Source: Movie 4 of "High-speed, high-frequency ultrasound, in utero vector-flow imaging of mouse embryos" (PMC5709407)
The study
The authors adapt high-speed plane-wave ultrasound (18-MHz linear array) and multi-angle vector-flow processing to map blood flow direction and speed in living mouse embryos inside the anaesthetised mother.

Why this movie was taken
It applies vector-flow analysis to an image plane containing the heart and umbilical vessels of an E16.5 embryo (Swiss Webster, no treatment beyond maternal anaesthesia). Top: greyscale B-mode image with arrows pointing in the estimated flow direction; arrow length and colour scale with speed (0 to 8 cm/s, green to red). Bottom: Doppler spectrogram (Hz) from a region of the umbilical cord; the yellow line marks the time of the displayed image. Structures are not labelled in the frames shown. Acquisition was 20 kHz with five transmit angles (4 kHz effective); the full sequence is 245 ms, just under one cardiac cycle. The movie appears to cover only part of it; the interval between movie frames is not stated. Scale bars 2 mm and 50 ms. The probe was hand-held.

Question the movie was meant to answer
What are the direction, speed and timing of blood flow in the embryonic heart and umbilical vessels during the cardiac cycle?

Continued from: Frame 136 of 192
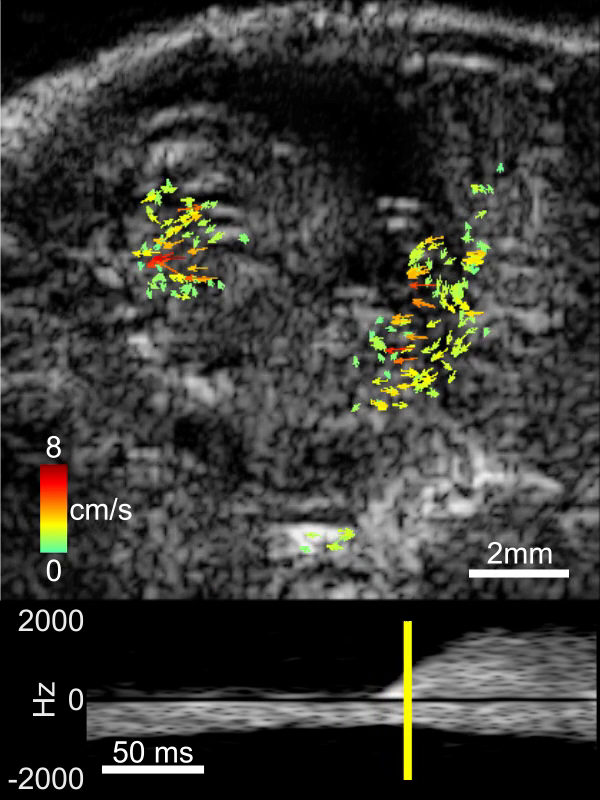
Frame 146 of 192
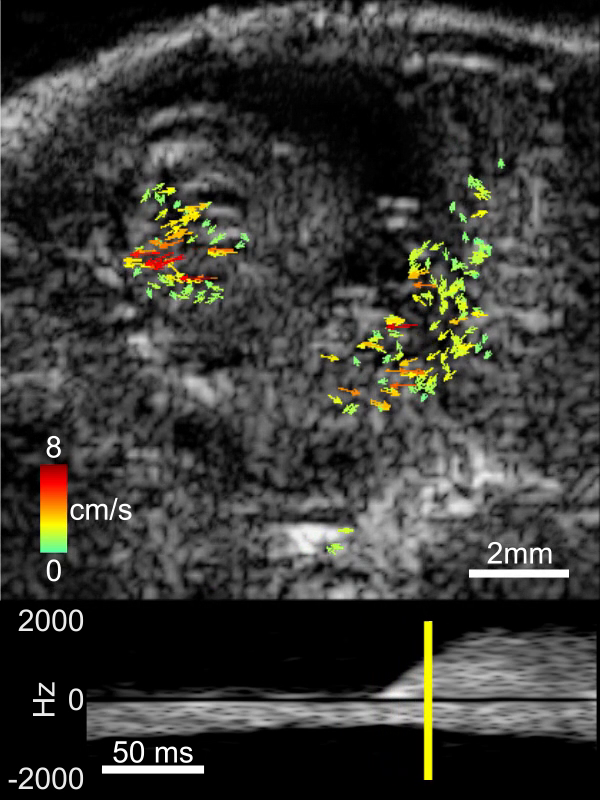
The ventricles are still ejecting, and their pulse continues to build in the umbilical artery. Over about 10 ms the arterial Doppler shift climbs steadily to roughly 60% of its coming peak. In the probable heart, the stream away from the cord side strengthens to about 7 cm/s across several neighbouring vectors. Early on, blood at 5–6 cm/s lines up behind it, briefly forming a path across much of the chamber before its rear part shortens. That organisation suggests blood converging on an outlet, though no outflow vessel or valve is identifiable. The opposing upper stream persists, so swirl or a second chamber remains likely.

At the cord's inner end, vectors at 3–5 cm/s facing back toward the cord persist and spread deeper into the embryo. They are probably arterial blood leaving it: colour Doppler shows a limb here that fills only with the pulse, flowing away from the probe before the probe-directed strip beside the vein. The fast segments inside the vein, probably that strip, flicker. The vein otherwise flows inward at about 1–4 cm/s, and its spectrogram band barely widens, so placental return shows no matching surge.

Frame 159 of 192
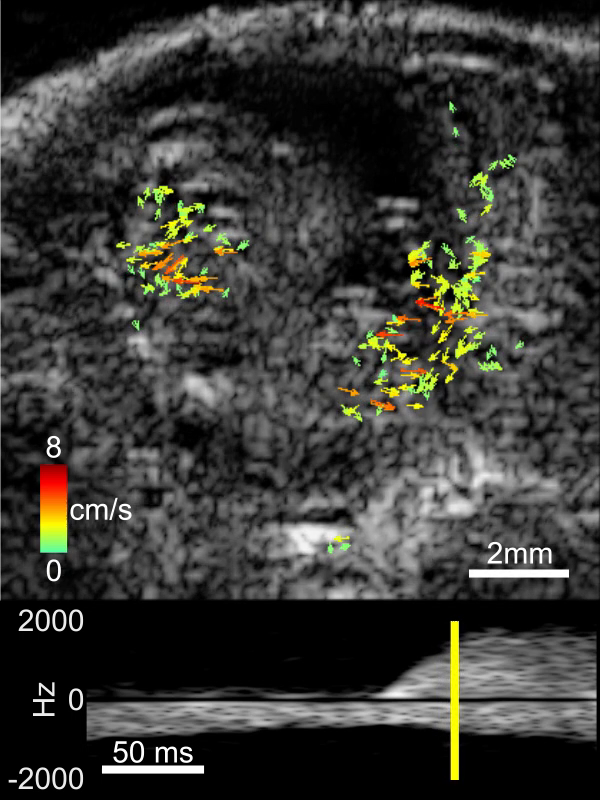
The ventricles are probably still ejecting, with a dip in speed, while the pulse they launched is still building in the umbilical artery. Over about 13 ms, blood moving away from the cord side of the probable heart slows from about 7 to 5–6 cm/s, mostly in the second half, yet keeps its direction. Meanwhile the arterial Doppler shift climbs more gradually to roughly three-quarters of its peak. Pulse travel time and elastic arteries storing and then releasing ejected blood could explain this mismatch, but a jet shifting out of plane would also look slower.

Slow vectors at the cord's superficial end extend about 1 mm farther toward the probe and persist, strengthening the case for outward arterial flow there. At about 1 cm/s they are much slower than the spectrogram's upper edge implies, but the spectrogram is taken from mid-cord, where the artery runs along the vein, so the two need not match. The cord-facing inner vectors also persist.

The probable vein stays mostly at 1–4 cm/s and its band widens only slightly. The fast site on its inner side, probably the artery, shifts again.

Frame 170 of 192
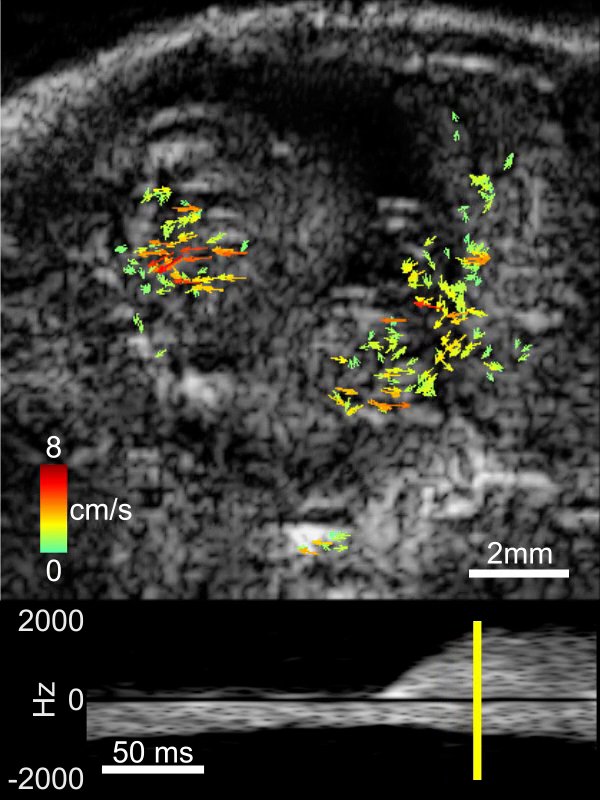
The ventricles are still driving blood hard while the umbilical arterial pulse nears its crest. Over about 11 ms, blood moving away from the cord side of the probable heart re-accelerates from 5–6 to about 7 cm/s, starting early and holding, and lines up across roughly 2.5 mm. The preceding dip was therefore probably a fluctuation or a jet shifting in the plane. An opposing stream near the upper margin quickens to about 5 cm/s from mid-interval, so swirl or a second chamber still overlaps.

The arterial Doppler shift reaches roughly 90% of its peak and is rising more slowly, as expected when placental runoff approaches arterial inflow. On the cord's outer, superficial side, a few vectors at about 5 cm/s build and persist, facing away from the embryo. They may be arterial, though they run across the beam.

The probable vein stays near 1–4 cm/s. The fast segments on its inner side, probably the artery, thin out, yet colour Doppler of that strip shows no loss of probe-directed flow, so this is more likely vector dropout than slowing. The venous band widens modestly, perhaps because arterial pulsation or atrial relaxation is aiding return.

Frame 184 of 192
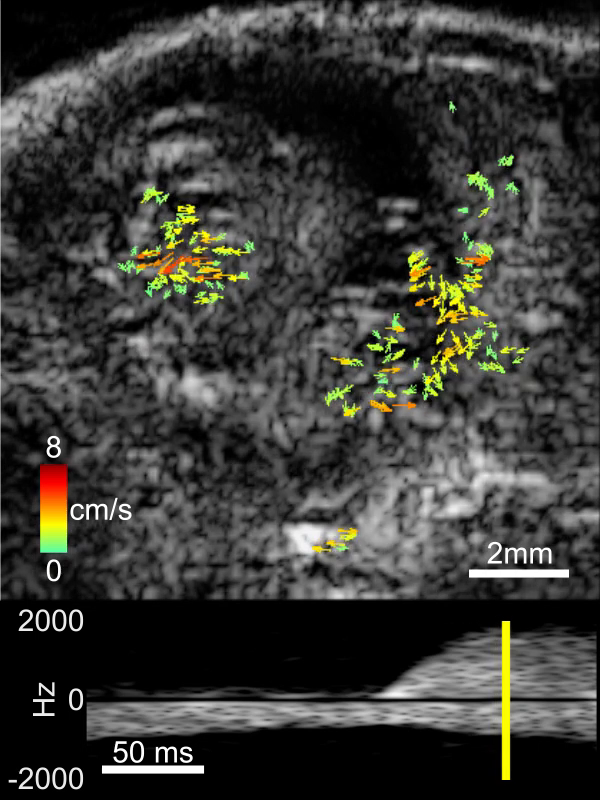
The umbilical arterial pulse has reached its crest while ventricular ejection is probably easing. Over about 14 ms the arterial Doppler shift flattens near its maximum, which suggests that driving pressure and placental resistance now nearly balance. In the probable heart, the core stream away from the cord side holds near 7 cm/s for most of the interval, then drops to about 6 cm/s near the end, while the area of fast blood around it shrinks by about a third. Slower blood at 3–4 cm/s behind it keeps the same direction, so blood is still being expelled. The opposing upper stream also slows. A cardiac decline just before the cord's crest passes would fit pulse travel and arterial recoil, but an earlier dip reversed, so end-ejection is not established.

The probable vein becomes more uniform, mostly 2–4 cm/s inward, and its spectrogram band holds the width it had regained, so a modest rise in placental return is maintained. An isolated 7 cm/s vector on its inner side, probably arterial, drops out early. The outer-side and inner-end vectors suspected to be arterial persist at about 5 cm/s.

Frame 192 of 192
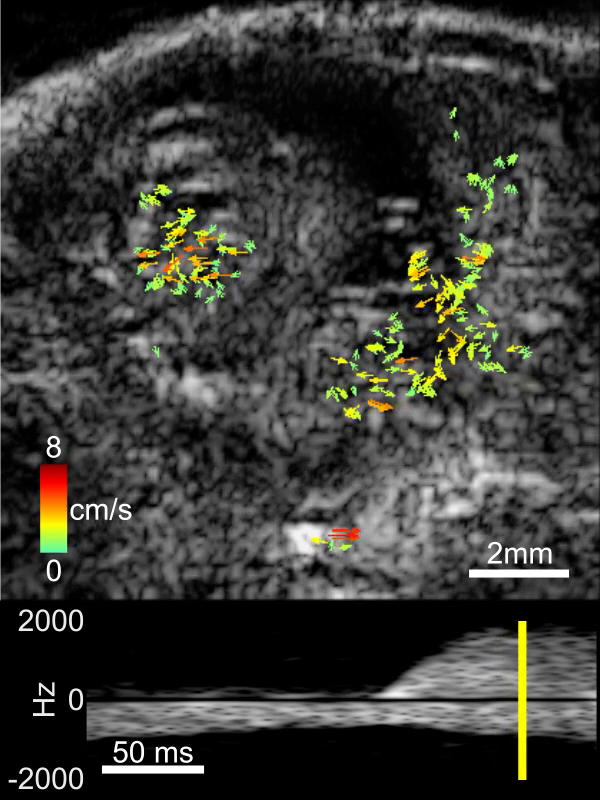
The umbilical artery remains near the plateau of its pulse while ejection in the probable heart eases a little further. Over about 8 ms the arterial Doppler shift stays at roughly 90% of its maximum, and the spectrogram keeps it near there to its end. Blood in the heart still moves mainly away from the cord side, but its fastest vectors slow to about 5–6 cm/s and moving blood narrows from roughly 2.7 to 2.3 mm. Falling ventricular pressure with elastic arteries sustaining cord flow would explain both. The movie stops before outflow ends or filling resumes, so end-ejection remains unproven.

The probable vein continues inward at about 2–4 cm/s with its band still modestly wide, so placental return persists alongside arterial outflow. Slow probe-directed blood at the cord's superficial end persists, consistent with that outflow.

Several deep vectors accelerate together and smoothly from about 3 to 7 cm/s, so random estimation error no longer explains them well. They could report a pulsatile vessel, but the adjacent bright reflector and across-beam direction leave a systematic artefact possible.

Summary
The embryonic heart sends blood to its own tissues and, in pulses, through the umbilical artery (single in the mouse cord [PMC4227466]) to the placenta, while the umbilical vein returns blood almost steadily. The time line advances about 1 ms per frame, so the movie covers about 192 ms.

From 0 to about 95 ms the umbilical artery was in diastole. The probable heart apparently filled: moving blood spread, most widely near 30 ms, then concentrated into streams toward the cord side. These reached 6–7 cm/s near 50 and 81 ms, then faded. Around 100 ms the main direction reversed, probably as ventricular contraction began. About 20 ms later the arterial pulse began in the cord, fitting pulse travel. Blood in the heart moved away from the cord side at up to 7 cm/s, began easing near 177–184 ms and slowed further to the end, while the arterial pulse rose over about 55 ms and stayed near its crest. The vein flowed inward throughout, mostly at 1–4 cm/s. The movie stops before outflow ends.

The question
Partly answered. Timing is clearest in the cord: frames 1–117 show little arterial flow, the upstroke begins near frames 117–123, and the crest arrives near 175–184. Inward flow in the vein is consistent throughout and agrees with the negative Doppler band. Arterial direction is poorly shown by the arrows, many of which point inward across the beam beside the vein. The paper's colour Doppler of the same beat (Supplementary Movie 3) settles its sign along the beam. Blood runs toward the probe in a strip along the vein's inner edge from about frame 117, and a deeper limb inside the embryo fills with the same pulse. The spectrogram sampled mid-cord, near that strip, and its peak implies at least 7 cm/s along the beam if the transmit frequency was 18 MHz. In the heart, frames 50–94 versus 107–192 show the main reversal, and colour Doppler reverses too, but without identified valves or chambers, filling and ejection remain inferences. Heart speeds are minimum estimates: other work measured inflow peaks of about 18 and 42 cm/s at 17.5 days [PMC3951091], beyond this 8 cm/s scale. Less than one beat is shown.

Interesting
1. The filling streams peaked separately, the upper near 50 ms and the lower near 81 ms. This could be passive then atrial-driven filling, two inlets, or blood crossing the plane. Atrial-driven inflow is the larger wave in fetal mice [PMC3951091], but the similar peaks here do not identify either. Confidence is low. ECG-gated imaging over several beats, with valves in view, would separate these.

2. The venous Doppler band narrowed from about 950 to 620 Hz as the arterial upstroke approached, then widened again to about 1000 by the end of the trace. Venous return may follow placental pressure, arterial pulsation in the cord or atrial relaxation. The change is fairly certain, its cause is not. Recording the vein at the placental end, mid-cord and ductus venosus would show which way the wave travels.

3. The umbilical artery showed almost no late-diastolic flow at E16.5. In other work end-diastolic flow was detected in 38% of mouse umbilical arteries at E15.5 and 94% at E18.5 [PMC4227466], so this may be normal for the stage. High placental resistance or a slow heart under anaesthesia, giving long runoff, could contribute. The cycle exceeds 245 ms, so heart rate is below about 245 beats/min, in line with 219 at 17.5 days under isoflurane [PMC3951091]. Confidence is moderate, since wall filtering may hide slow flow. Varying anaesthetic depth and temperature would test it.

